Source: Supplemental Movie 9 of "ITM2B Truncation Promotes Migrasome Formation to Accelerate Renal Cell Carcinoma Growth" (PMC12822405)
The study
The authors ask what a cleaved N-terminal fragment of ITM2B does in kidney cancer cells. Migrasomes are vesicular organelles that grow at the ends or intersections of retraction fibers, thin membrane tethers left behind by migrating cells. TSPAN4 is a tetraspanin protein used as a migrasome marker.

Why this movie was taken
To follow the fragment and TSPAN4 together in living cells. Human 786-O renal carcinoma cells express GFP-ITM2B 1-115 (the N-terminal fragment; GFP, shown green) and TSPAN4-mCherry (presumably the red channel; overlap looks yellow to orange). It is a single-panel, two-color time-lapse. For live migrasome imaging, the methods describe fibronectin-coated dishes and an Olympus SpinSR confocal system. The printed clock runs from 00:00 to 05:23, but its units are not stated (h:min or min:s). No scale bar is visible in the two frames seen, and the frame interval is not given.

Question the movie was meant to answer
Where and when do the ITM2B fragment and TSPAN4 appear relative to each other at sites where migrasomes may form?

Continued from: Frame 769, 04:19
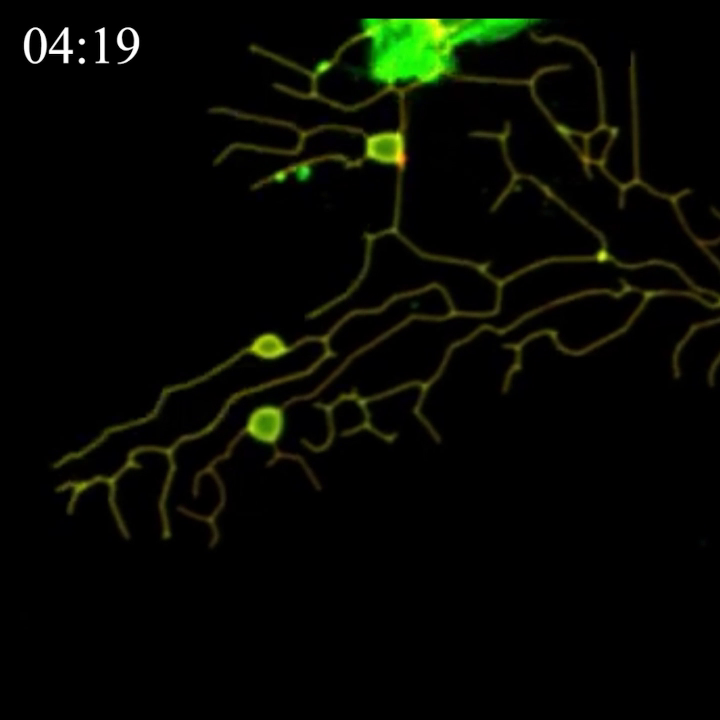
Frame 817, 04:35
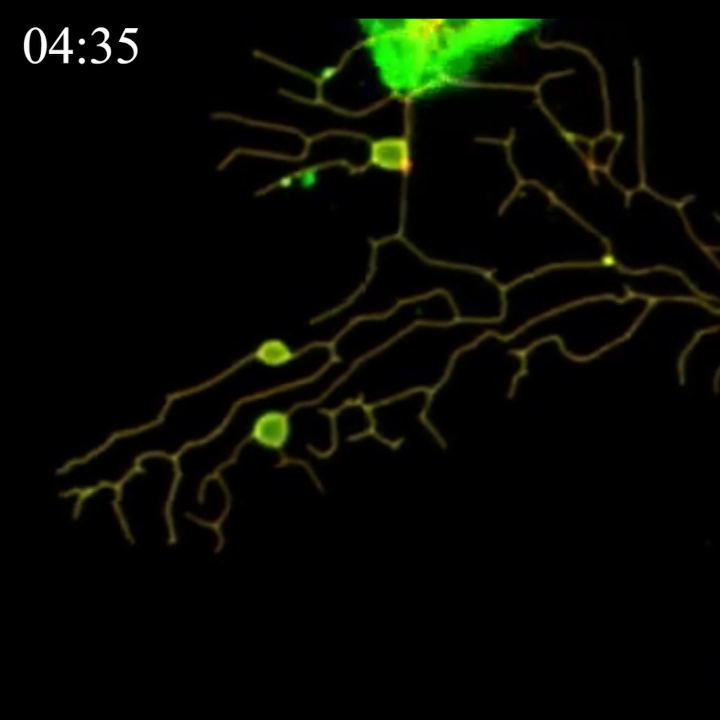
The cell at the network's edge protrudes again, and this time it fills in a broad front instead of sending out only spikes. The lobe edges back over the topmost junction by 04:21 and retreats slightly by 04:24. By 04:27 fragment-labelled membrane has closed the gap between the lobe and the streak beside it. The resulting wedge persists to 04:35, its point resting on the junction, even as its right-hand margin keeps changing. The cell may be gripping the fiber there while a lamella spreads between attachment points, though neither actin nor adhesions are labelled. The patch carrying both proteins stays behind the new margin.

The large fragment-rich bodies hold their size. The one called triangular is now plainly four-sided, so fiber pull probably still shapes it, while the lower body stays round. The TSPAN4-rich spot remains distinct at its corner, and the small junction spot persists with both proteins. The network-wide shift toward TSPAN4 signal around 04:27–04:30 is color flicker, not recruitment.

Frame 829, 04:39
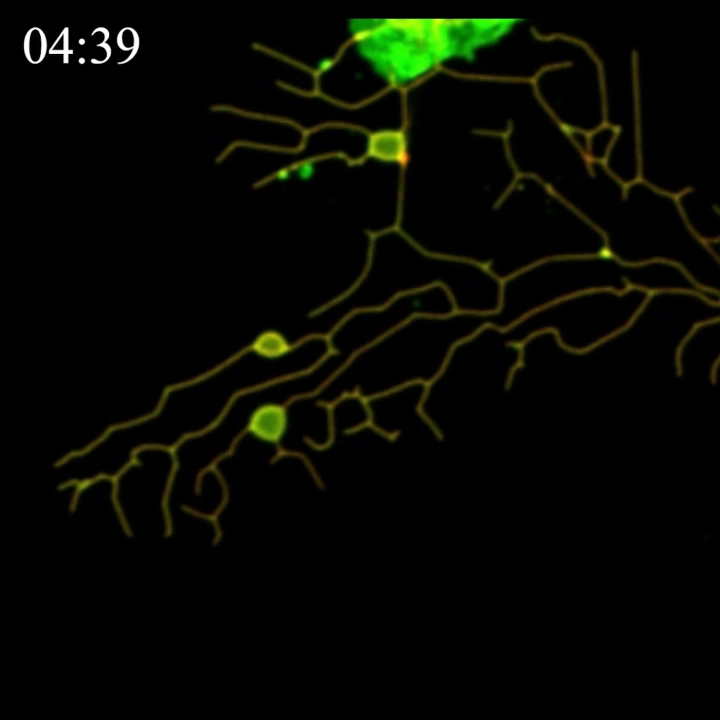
The cell at the network's edge gives up its pointed front and rounds back, so its hold on the topmost junction was brief. The wedge blunts into a rounded lobe by about 04:37, still touching the junction. By 04:39 the margin has become scalloped and pulled back, exposing the junction and the start of the fiber to its right; the retreat is small but exceeds the shared drift of the network. The grip suggested in the previous note was therefore weak or short-lived. Loss of adhesion, local contraction or stalled actin growth could each cause this, and none is labeled. The uncovered fibers remain continuous and in place, so the cell again leaves without visibly tearing them.

The three large fragment-rich bodies keep their size: the one nearest the cell stays four-sided, the lower one round. The TSPAN4-rich spot remains distinct at its corner, and the small junction spot still carries both proteins. The slightly stronger fragment tint at 04:39 affects all fibers together as the image sharpens, so it does not show new delivery.

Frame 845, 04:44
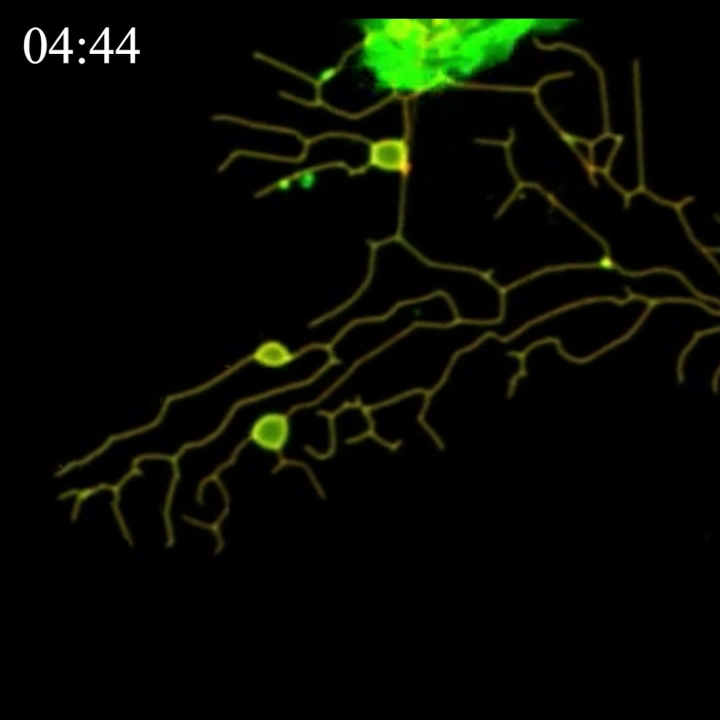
The cell at the network's edge keeps testing the fibers with brief spikes while its main spread turns sideways. A fragment-rich spike drops from the topmost junction beside the main fiber at about 04:40 and is gone by 04:42. Another forms on the opposite side at 04:43 and disappears by 04:44. Meanwhile the margin extends toward the right-hand fibers and draws in slightly on the other side, beyond the shared drift. Filopodia that fail to adhere beside a spreading lamella would explain this, though actin is unlabelled.

The main fiber between the junction and the four-sided body looks thicker and more TSPAN4-tinted from 04:40, and partly doubled by 04:44. The cell may have left a fine membrane strand as a spike withdrew, or a thin protrusion may still lie there. Other fibers show no such doubling, so general color misalignment is unlikely.

The large bodies keep their size, and the TSPAN4-rich spot stays at its corner without clear growth.

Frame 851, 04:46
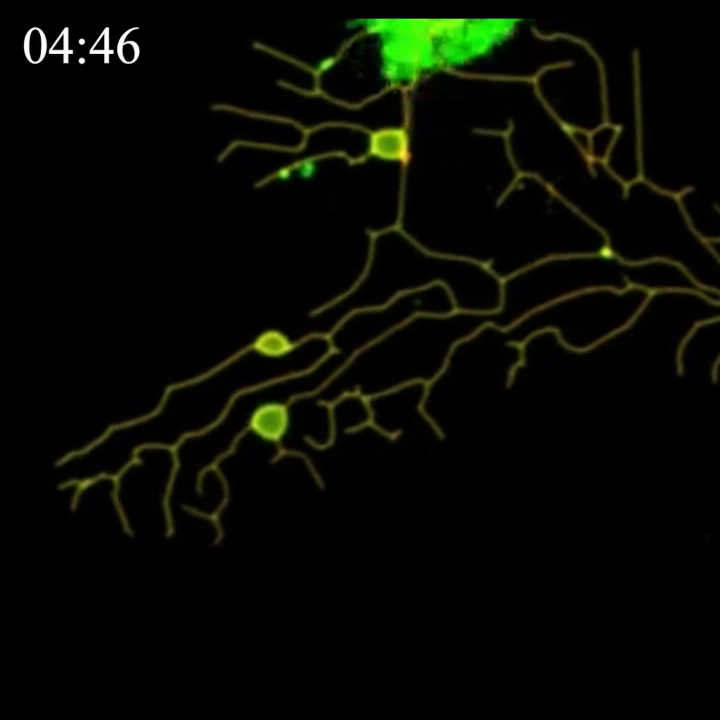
The cell at the network's edge contracts again, ending the latest sideways spread. The lobe over the topmost junction narrows by 04:45, exposing more of the fiber to its right. By 04:46 the margin reaching toward the right-hand fibers has also pulled in, by more than the shared drift of the network explains. That spread was therefore another transient lamella, probably lost through weak adhesion or local contraction. The patch carrying both proteins is now mostly out of view, and since drift carries part of the cell out of the field, this is not evidence of transport.

The main fiber between the junction and the four-sided body stays thick and TSPAN4-tinted as the edge withdraws, though its doubling is less distinct. This modestly favors membrane left behind over an active protrusion.

The three large fragment-rich bodies and the small junction spot hold their size. The TSPAN4-rich spot stays at the four-sided body's corner, with no visible recruitment or mixing.

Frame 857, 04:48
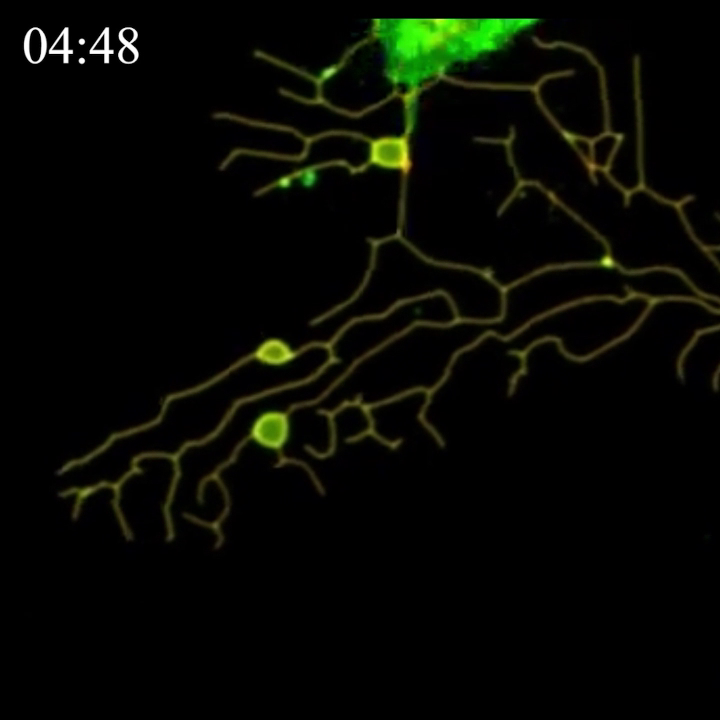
The cell at the network's edge sends a new protrusion down the main fiber. By 04:47 the segment between the topmost junction and the four-sided body has shifted from its TSPAN4 tint toward fragment signal. At 04:48 a tapered, fragment-rich spike abruptly appears along its side, broad at the junction and ending just above the body. An actin-driven filopodium or narrow lamella using the fiber as a track would fit, though actin is unlabelled and so far the full spike is seen only at the end of the interval. The earlier preference for membrane left behind is therefore weakened: the thickened segment may have held a thin protrusion still connected to the cell, or the new spike may be covering a remnant.

The spike does not visibly enter or engulf the four-sided body, which keeps its size and rim, with the TSPAN4-rich spot distinct at its corner. The other large bodies and the small junction spot are unchanged, so no transfer of material to them is evident.

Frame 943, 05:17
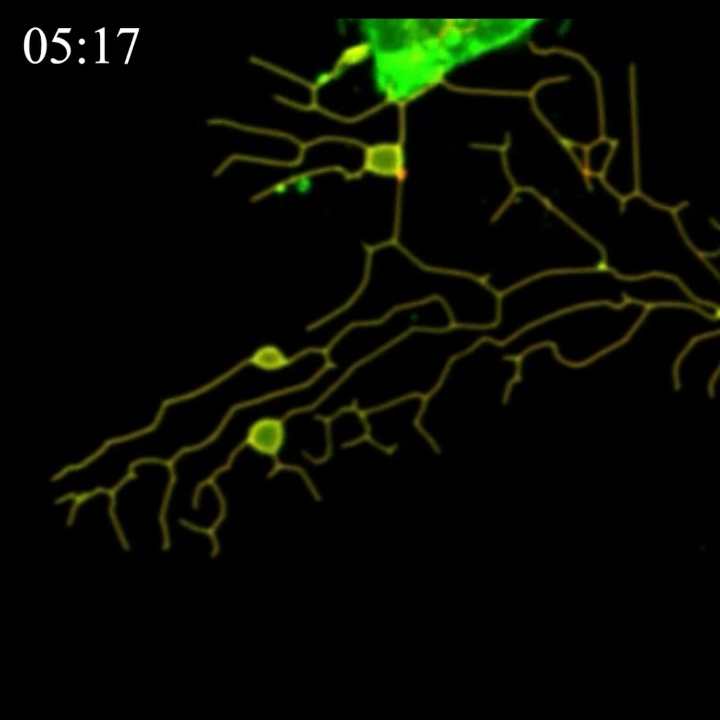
The cell at the network's edge withdraws its spike from the main fiber, then repeats the cycle. Fragment-rich membrane lines the fiber down to the four-sided body's corner until 04:50 and is gone by 04:51; by 04:58 the margin is ragged. Weaker fragment-rich streaks return beside the fiber around 05:03–05:07. By 05:17 a smooth, broad lobe rests at the topmost junction and the fiber below is single again. The earlier thickening was therefore probably a transient protrusion rather than a lasting membrane deposit.

Far from the cell, the small junction spot sheds a packet. At about 05:04 it abruptly loses roughly half its signal in both proteins, and a smaller body carrying both appears beside it on the outward fiber. At 05:06 one lies most of the way along that fiber, and from 05:07 a spot holds at the next junction, at the limit of the view. This is most simply one packet moving along the tether, so fibers can carry concentrated fragment and TSPAN4 together, although the jumps between frames leave its path inferred.

A body carrying both proteins also appears on the upper left fiber at 05:07–05:08, joined to the cell's edge, disappears, and returns by 05:17, suggesting a cell protrusion or mobile membrane pool.

The four-sided and lower bodies hold their size, the long-fiber one shrinks slightly, and the TSPAN4-rich spot remains distinct.

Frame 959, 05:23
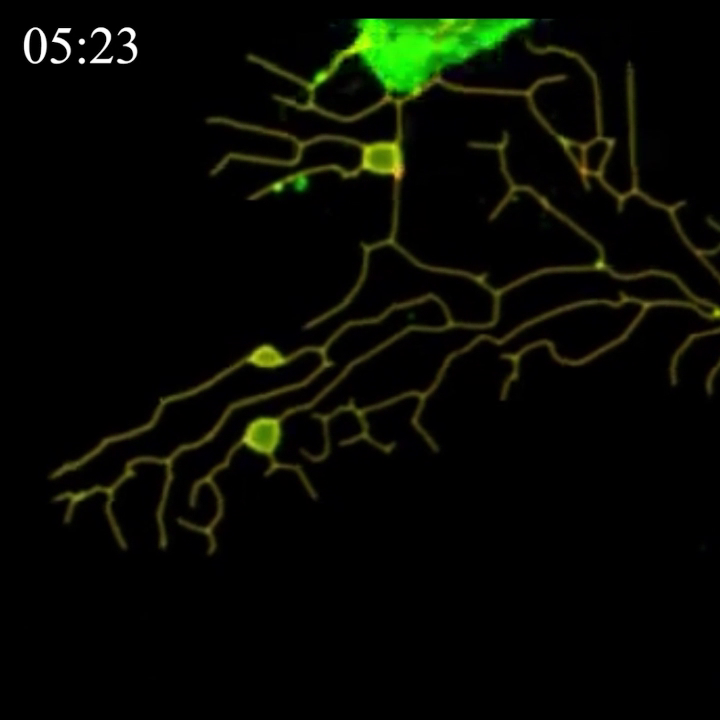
The cell at the network's edge goes through one more retract-and-protrude cycle and draws in the membrane beside it. Its smooth lobe turns ragged by 05:19 and narrows to a short peg still touching the topmost junction at 05:20, as if held there by a last adhesion. It then rounds out again and pulls back slightly by 05:23. Meanwhile the body carrying both proteins on the upper left fiber lies progressively closer to the cell from about 05:20, until only a tapering strand from the margin remains. It was therefore probably a bulge in a protrusion still continuous with the cell, not a migrasome, though uptake of a separate body cannot be excluded.

The three large fragment-rich bodies keep nearly the same size, with dim centers that are clearer in TSPAN4 than in the fragment. The small junction spot dims no further, and the packet it probably shed stays at the next junction, so the loss was a single event rather than gradual dispersal. The TSPAN4-rich spot looks fainter at the very end, when image quality drops, but never visibly spreads into the neighboring body. Overall, no separate TSPAN4 focus came before the fragment at the lower body or the long-fiber swelling, but TSPAN4 did build up there with it or soon after.

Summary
The 786-O cells' retraction fibers form a pinned membrane network that both proteins share at low level. Fragment-rich swellings first fade and then recover (00:00–01:06). From about 01:06 to 01:44, the junction above the TSPAN4-rich spot and a lower junction inflate into angular compartments, and a swelling already on the long fiber enlarges. After a pause near 02:03 they grow until about 04:00, the lower body nearly threefold in area and the other two about twofold, and become rounder or broader. Afterward the upper body still gains about a fifth, the lower one a tenth, and the long-fiber one shrinks slightly. Bright rims and dim centers suggest membrane around a lumen, as in migrasomes, and membrane probably arrives through the fibers. Other accumulations disperse, so only some sites mature. A distant junction gains a small spot carrying both proteins at 03:14 and apparently sheds a packet along its fiber at 05:04–05:07. A cell edge flickers into view from about 01:43, crawls onto the upper fibers from about 02:52, pulls aside one of two strands in the main fiber, then protrudes and withdraws repeatedly until 05:23. It engulfs none of the three large bodies.

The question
The movie answers this partly. On the long fiber, the swelling is fragment-rich and TSPAN4-poor at 00:00; TSPAN4 gathers there from about 00:40, as it recovers and inflates. That fits the known pathway in which swellings form first and TSPAN4 then stabilizes them (PMC9950420). At the lower junction the two rise together from about 01:11, within the frame interval, with no TSPAN4 focus beforehand; the upper junction lies too close to the TSPAN4-rich spot to tell. The fragment becomes more enriched, roughly four times the fiber level against three for TSPAN4. The bodies do not clearly catch up in TSPAN4 later: the more mixed look after 04:00 is shared by the whole network. TSPAN4 marks their rims more sharply, while the fragment also fills much of their interior. The small spot appears with both at once. Recruitment or causation is not shown.

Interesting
1. The TSPAN4-rich spot touches the growing upper body from 01:06 to 05:23 without clear merging. It could be a separate membrane domain or an attached vesicle. Its separation is fairly certain, its identity unknown. FRAP and correlative electron microscopy would test exchange and structure.

2. Swellings shrink, recover or mature, and two sites that gained both proteins (a left corner and a lower branch point) still dispersed, while small round fragment-rich bodies persisted without swelling. A threshold in TSPAN4, membrane supply or curvature may select the sites. The different fates are clear; the cause is a guess. Cholesterol depletion, TSPAN4 knockdown and the fragment titrated against a membrane-GFP control would test it.

3. Fibers seem to act as transport lines. The upper body takes in its neighboring stem around 02:37–02:46, and a packet with both proteins appears to move between junctions at 05:04–05:07. The start and end positions are clear; the path between them is inferred. Faster imaging with photoconverted fiber membrane would show whether such packets feed the bodies.

